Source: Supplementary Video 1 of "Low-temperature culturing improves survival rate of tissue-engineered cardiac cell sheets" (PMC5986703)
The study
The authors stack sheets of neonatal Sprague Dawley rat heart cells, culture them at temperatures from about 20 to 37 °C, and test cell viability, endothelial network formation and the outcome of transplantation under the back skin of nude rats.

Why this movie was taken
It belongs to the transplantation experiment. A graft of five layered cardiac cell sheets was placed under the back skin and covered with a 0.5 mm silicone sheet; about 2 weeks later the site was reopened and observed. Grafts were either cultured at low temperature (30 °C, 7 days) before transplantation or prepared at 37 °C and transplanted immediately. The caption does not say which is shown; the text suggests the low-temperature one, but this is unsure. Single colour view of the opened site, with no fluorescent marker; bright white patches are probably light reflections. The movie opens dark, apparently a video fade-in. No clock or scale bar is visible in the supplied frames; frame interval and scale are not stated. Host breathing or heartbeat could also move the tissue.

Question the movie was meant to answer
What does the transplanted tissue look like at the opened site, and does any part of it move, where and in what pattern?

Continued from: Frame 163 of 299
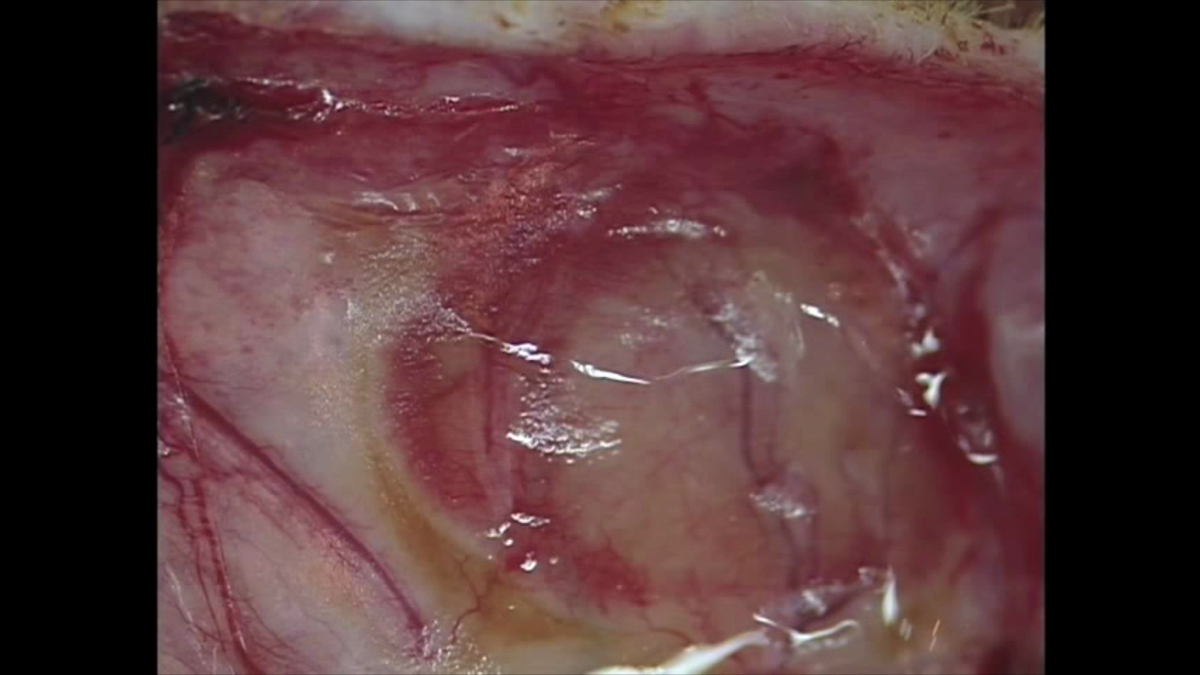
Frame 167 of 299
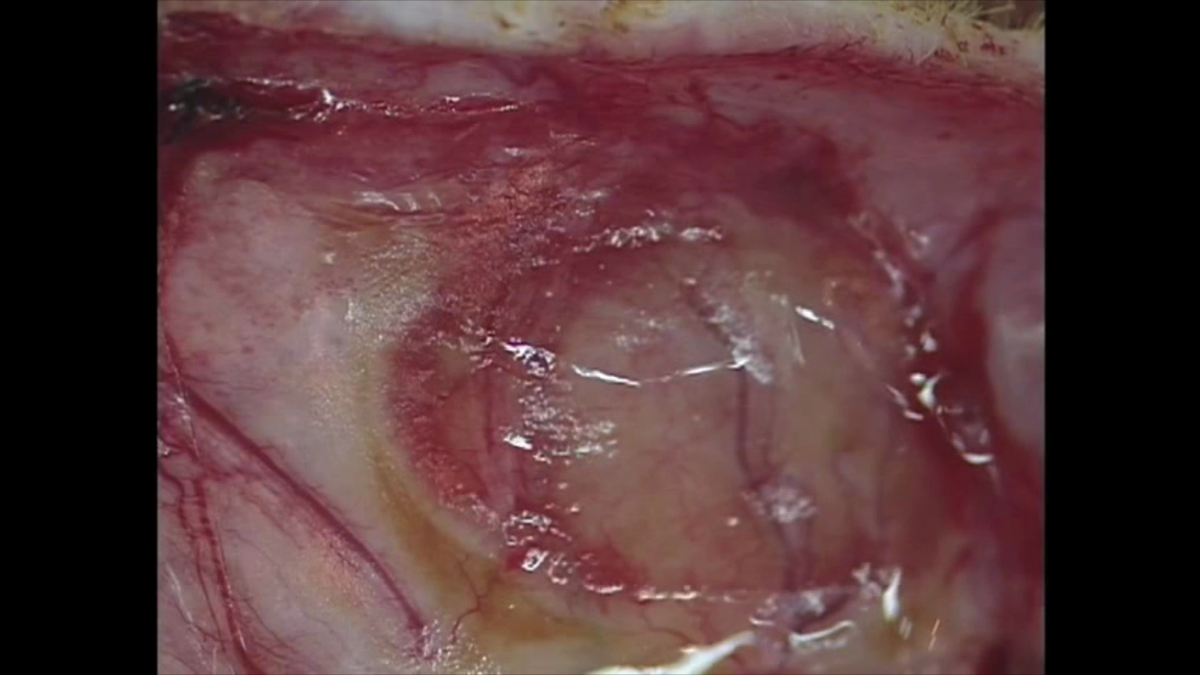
The tissue within the rounded area twitches again, in the same places as before, so this is probably a second beat of the graft. It starts from near-complete rest and is still building after about three frames. The crescent moves inward and the central long vessel moves toward it, by roughly a third of the vessel's width so far, so the two sides approach each other once more. Smooth reflections over the crescent break up first; puckering then appears at the crescent's lower end, and the chain of specks returns along the lower border, lengthening away from the crescent. Host tissue beside the crescent hardly moves.

The same regions converging again is what a fixed patch of coupled cardiomyocytes would produce, and it makes an isolated host muscle twitch less likely. The onsets are about 55 frames apart, but one interval can't establish regularity, and slow breathing transmitted locally remains possible. The lengthening chain might suggest excitation spreading through gap junctions, but the crescent, the centre and the opposite flank start to move within about a frame of one another. The chain is therefore more likely wrinkles growing as tension rises, and the video is too coarse to show electrical conduction.

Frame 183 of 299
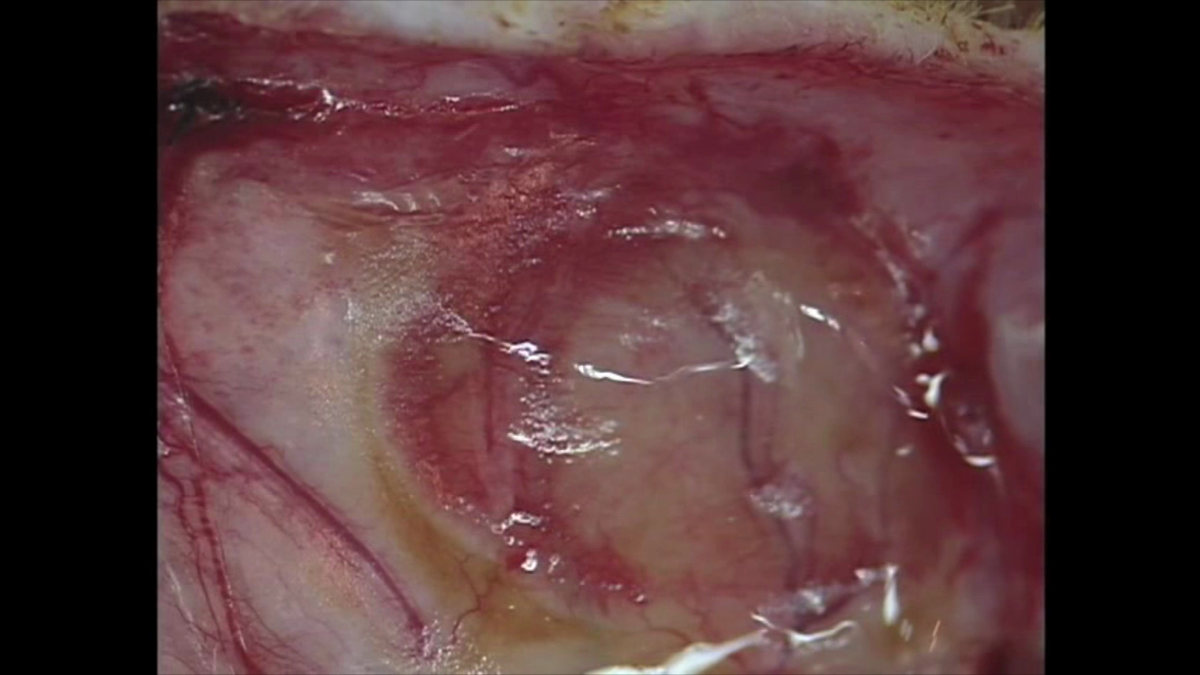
The tissue within the rounded area reaches the peak of its second twitch and then relaxes, repeating the rise and slower fall of the first. The crescent and the pale centre are drawn closest together about three to six frames after the interval starts, when puckering is strongest and specks line nearly the whole lower border. The pull then fades over ten or more frames: the long vessel slides back away from the crescent, the border chain breaks up, the line across the upper crescent re-forms, and the scattered reflections beside the crescent merge. A few specks remain at the crescent's lower end, and about a fifth of the crescent's displacement is left, so recoil is incomplete. Host tissue beside the crescent moves only slightly, toward the graft and back.

A matching time course and size in the same places strengthens the case for coupled cardiomyocytes contracting, then relaxing as they clear calcium, although locally transmitted breathing isn't excluded. The part of the chain farthest from the crescent appeared last and disappears first. A travelling wave would tend to release the earliest-activated tissue first, so this favours wrinkles tracking overall tension over visible conduction along the border.

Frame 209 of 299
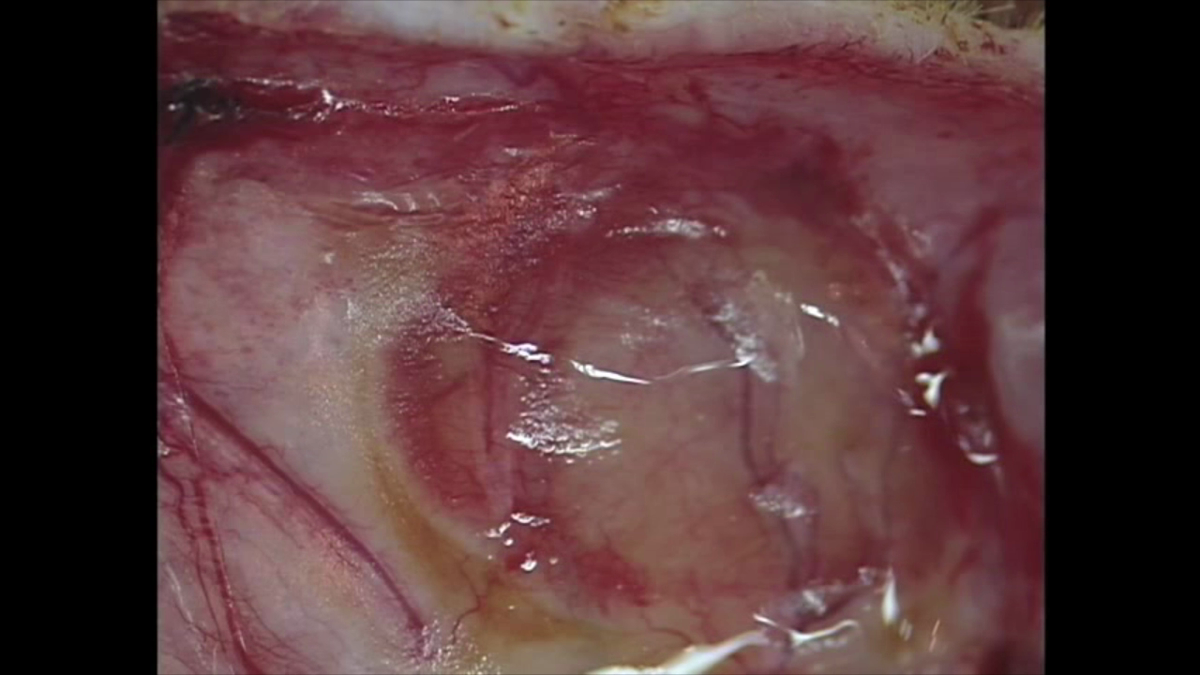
The tissue within the rounded area finishes relaxing from its second twitch and then rests, with no third one yet. Recoil has two phases. The fast fall is almost over as the interval begins, and the last specks at the crescent's lower end fade within the first few frames. What remains, about a tenth to a fifth of the peak displacement, then creeps away until around frame 200, in the crescent and lower border as well as on the opposite flank, where a small wet glint disappears in the last third. The first twitch ended the same way, so the late recovery repeats as well as the contraction. The fast part probably follows calcium removal and the end of sarcomere shortening. The slow tail could be viscoelastic recoil of graft, capsule and surface fluid, or a slow end to the muscle's own relaxation.

The long vessels over the graft and the host vessels outside hold still once the tail has ended. About 45 frames have passed since the second onset, so this pause still fits the earlier spacing of about 55. A slow graft pacemaker predicts a third twitch roughly ten frames from now; slow, regular breathing would predict the same, so timing alone won't separate them.

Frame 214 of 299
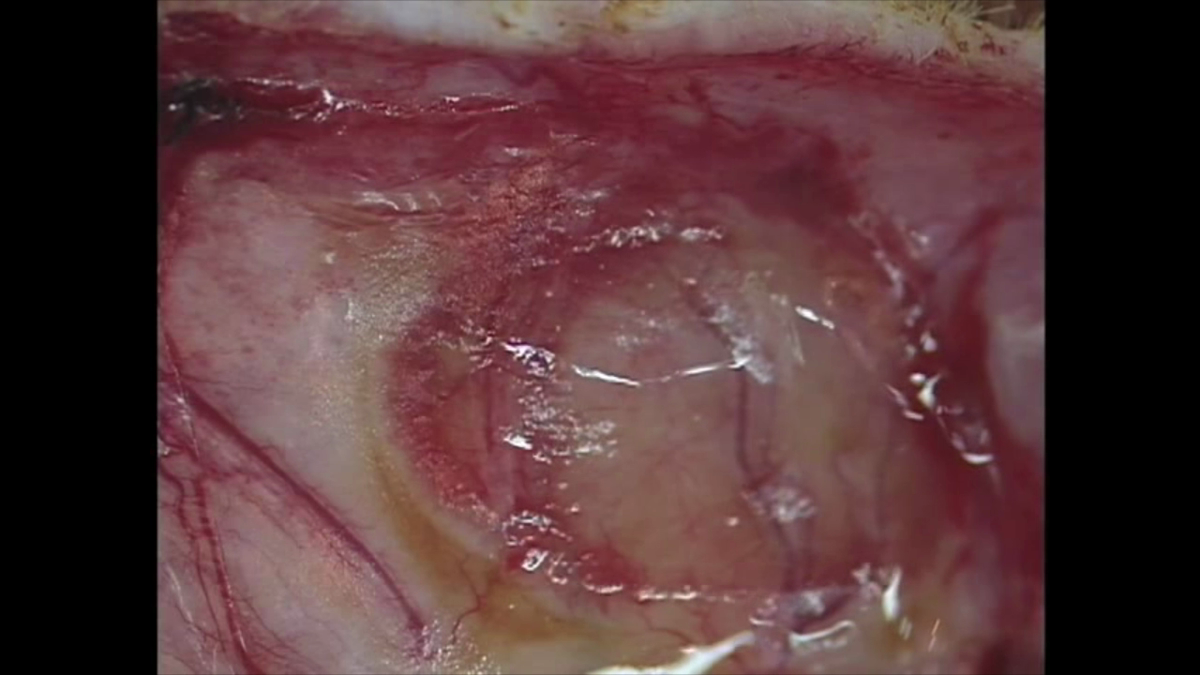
The tissue within the rounded area starts a third twitch, probably another graft beat, about eight frames earlier than I predicted. After a frame or two of rest, smooth reflections along the upper border and over the crescent begin to break up. Specks then gather at the crescent's lower end, and over the last two frames they fill in along the lower border. The crescent moves inward while the pale centre and its long vessel are drawn toward it, the vessel by roughly a third of its width so far; host tissue beside the crescent hardly shifts.

Three twitches starting in the same places, converging the same way and building over the same few frames make repetition clear, and fit a fixed patch of coupled cardiomyocytes. The spacing is not strictly regular: about 55 frames, then about 47. Spontaneous pacing in such grafts can vary from beat to beat, so this fits a slow graft pacemaker. It counts against a strictly timed source such as a ventilator, if one was used, but unassisted breathing can vary too. The local, inward pull therefore remains stronger evidence than timing.

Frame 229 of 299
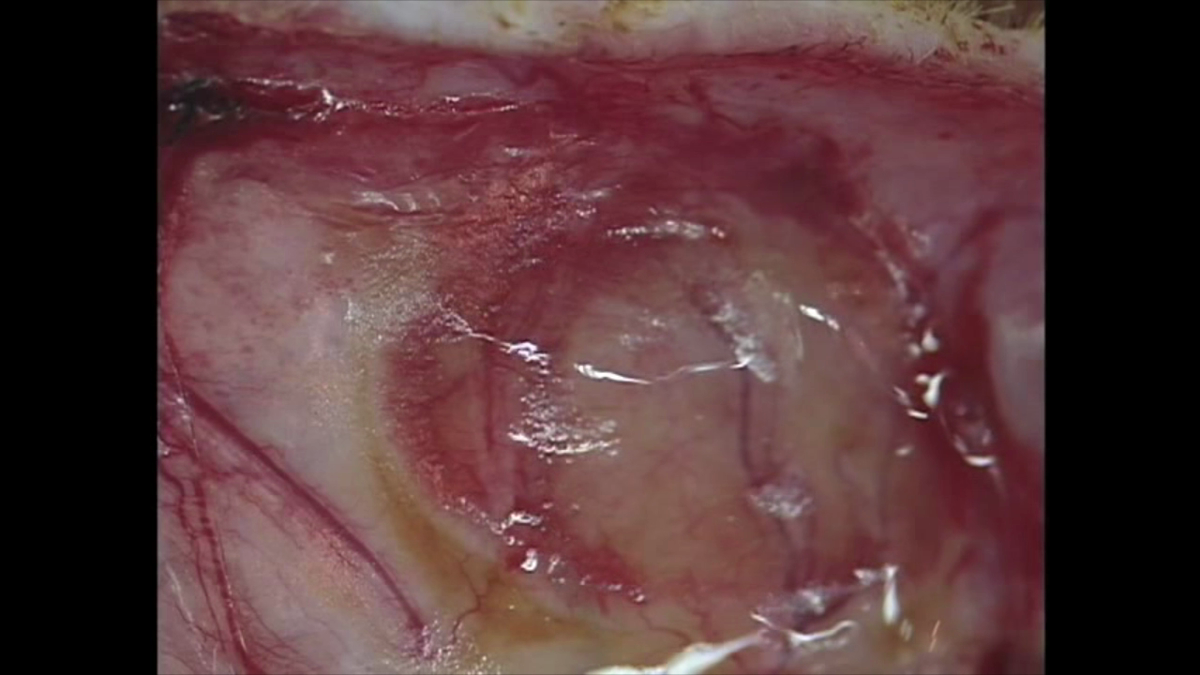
The tissue within the rounded area peaks in its third twitch and relaxes, again with a rise over about eight frames from onset and a slower fall. Crescent and centre are closest together, and puckering strongest, about three to six frames in, when specks line nearly the whole lower border. The line across the upper crescent then re-forms, the chain farthest from the crescent disappears, and reflections beside the crescent merge. A few specks remain at the crescent's lower end, so recoil is incomplete. Cut skin stays almost still, and host tissue beside the crescent is tugged only slightly toward the graft.

Three twitches now share this order of release, as expected if the same coupled cardiomyocytes shorten together and then clear calcium. The third came early yet keeps the same size and time course to within about a frame or two, so the rest between beats varies more than the contraction itself, which suits an irregular pacemaker.

The tissue on the opposite flank moves toward the crescent in step with the rest and returns just as soon, so it isn't lagging. Only a small glint there comes late, near the peak, and persists; it probably marks a tilt of the wet surface that needs little tension to hold. Shortening lies mostly between the crescent and the middle of the area, with the far half carried along, so that flank may be pulled more than it pulls.

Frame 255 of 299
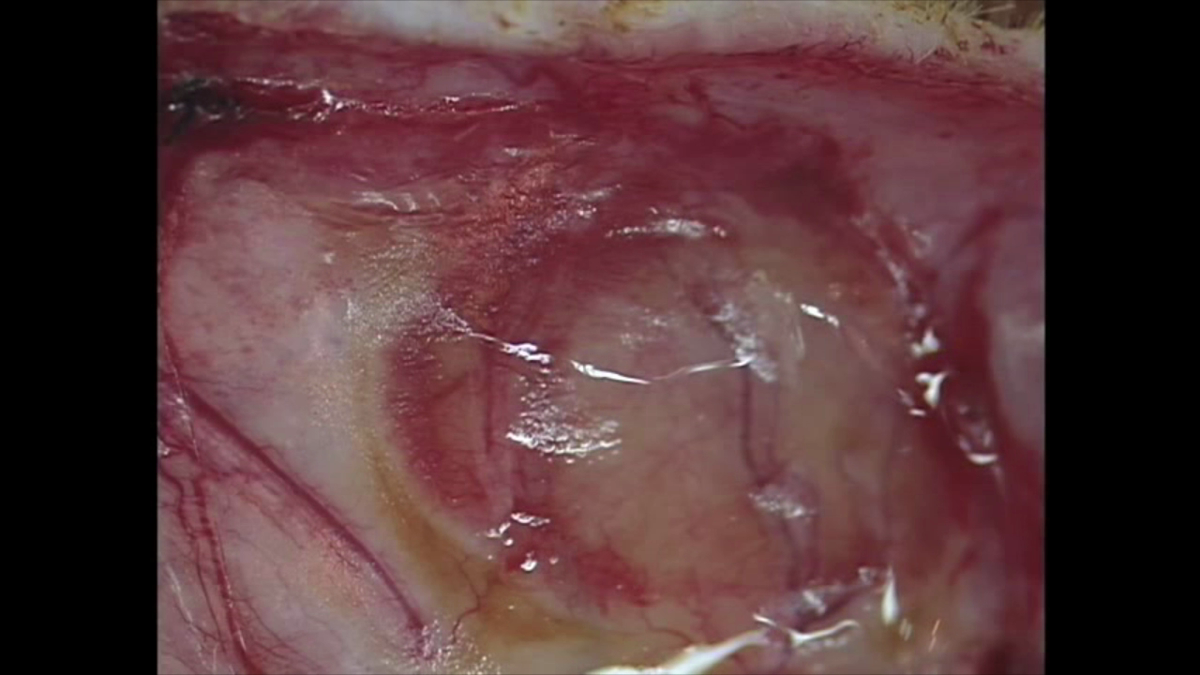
The tissue within the rounded area completes its third relaxation and comes to rest, with no fourth twitch yet. The last specks along the crescent's lower end and lower border clear within roughly the first ten frames, after which the crescent surface stays smooth. A slow tail follows: the crescent, lower border and opposite flank creep the last tenth or so of the way back, and the small glint on that flank goes out only near the end, as in the second cycle. Three recoveries with a quick and then a slow phase fit cardiomyocytes clearing calcium and releasing most tension first, while passive tissue, surface fluid or a last trace of muscle tension settles more slowly. The host vessels beside the crescent are still.

At rest, the crescent shows fine branching streaks, and its redness has not visibly changed with relaxation. That fits a vascularised border better than pooled blood, but doesn't demonstrate flow into the graft.

About 44 frames have passed since the third onset, less than either earlier spacing, so this pause isn't a missed beat. Another twitch is plausible within the next dozen or so frames.

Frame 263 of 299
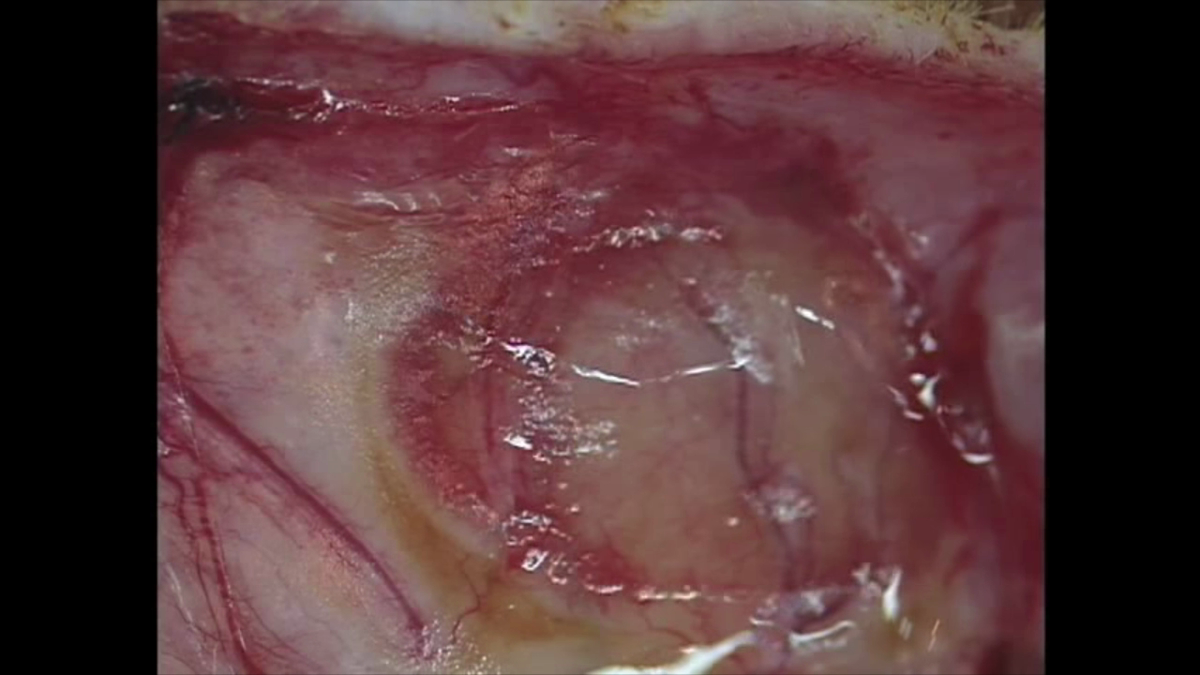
The tissue within the rounded area starts a fourth twitch, probably another graft beat, after resting for most of the interval. The surface over the upper crescent shows the first faint change, then within about three frames the crescent puckers, reflections along the upper border break up and specks line the lower border. Reflections on the opposite flank also fragment. The crescent moves inward and the central long vessel moves toward it, by about a third of the vessel's width so far, while host tissue beside the crescent hardly moves.

Onsets have now been separated by about 55, 47 and 49 frames, so the tissue has a slow, somewhat variable rhythm, as expected if graft cells pace themselves. Breathing transmitted locally could still produce such timing, but would not readily draw the two sides together.

The crescent, centre and opposite flank are all engaged within a few frames, which suits well-coupled cardiomyocytes. In neonatal rat cardiomyocyte monolayers, excitation travels at roughly 13-15 cm/s (PMC10920281), so it could cross a small graft in a few video frames or fewer. Without a scale or clock, the order seen here cannot locate a pacemaker or measure conduction.

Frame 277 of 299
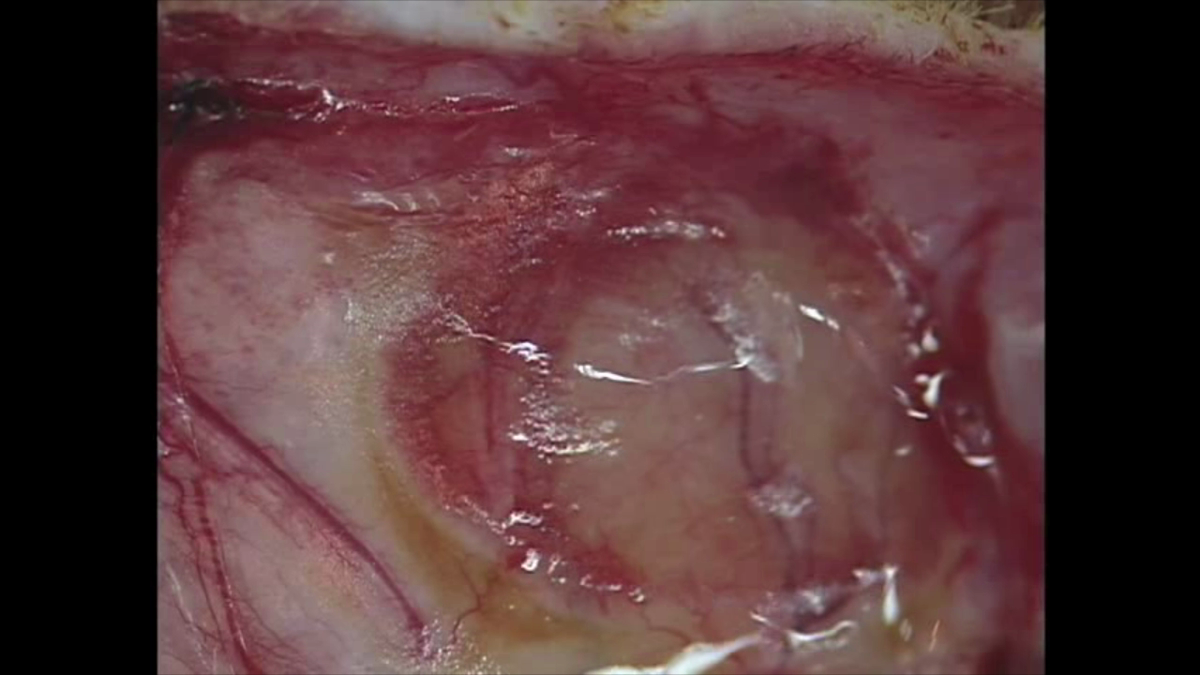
The tissue within the rounded area reaches the peak of its fourth twitch and starts to relax, probably as graft cardiomyocytes clear calcium and their sarcomeres release tension. Specks line nearly the whole lower border about three to six frames in, when the crescent and the centre are closest together. The part of this chain farthest from the crescent then breaks up and disappears, while the line across the upper crescent re-forms. Specks persist at the crescent's lower end, so recoil is incomplete. Host tissue beside the crescent is again pulled only slightly toward the graft and released.

Repeating the same extent, to within several percent, and the same order of release suggests that each beat recruits much the same tissue, as all-or-none excitation through gap junctions would, although locally transmitted breathing isn't excluded.

The pale centre and its long vessel slide back toward the opposite flank as tension falls, so the centre takes part in each beat, by its own shortening, by a pull from the crescent side, or both. The opposite flank returns with them. The small glint there again appears near the peak and outlasts the border chain, but it reports a surface tilt that persists at low tension, and doesn't show that this tissue lags.

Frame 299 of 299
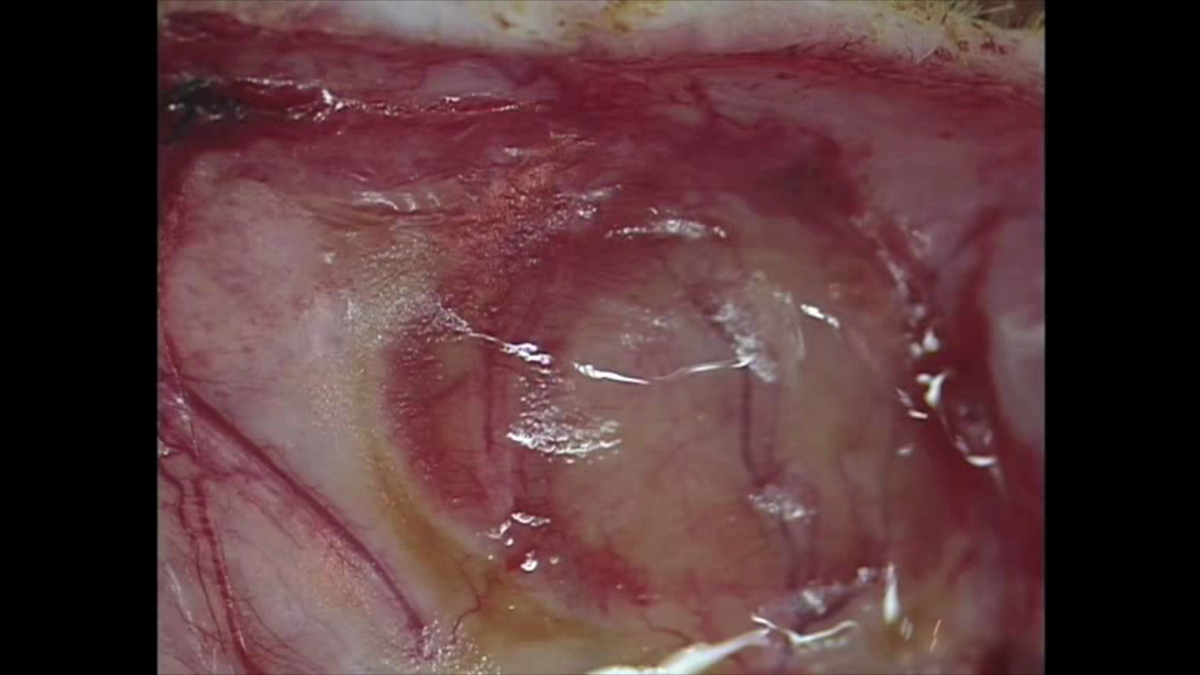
The tissue within the rounded area relaxes from its fourth twitch and is almost at rest when the movie ends. The remaining specks along the lower border break up first, those at the crescent's lower end clear within about ten frames, and the crescent surface then stays smooth. Recoil isn't quite complete: about a tenth of the crescent's displacement remains, and the small glint on the opposite flank is still fully present, in line with the slow tail that closed the earlier beats.

The movie stops about 39 frames after this onset, sooner than any earlier interval, so the missing fifth twitch doesn't mean the rhythm failed. Four local contractions with the same size and timing, each drawing the crescent and the centre together while the host tissue beside the crescent is only tugged, make a self-paced, electrically coupled graft the likeliest reading. Stacked rat cardiomyocyte sheets are known to beat spontaneously under rat skin, with electrical potentials distinct from the host heart's (PMC7795136). Locally transmitted breathing remains possible, though less likely; simultaneous electrical recordings from graft and host would separate them. Vessels at the border fit blood supply supporting this survival, but flow into the graft was never shown.

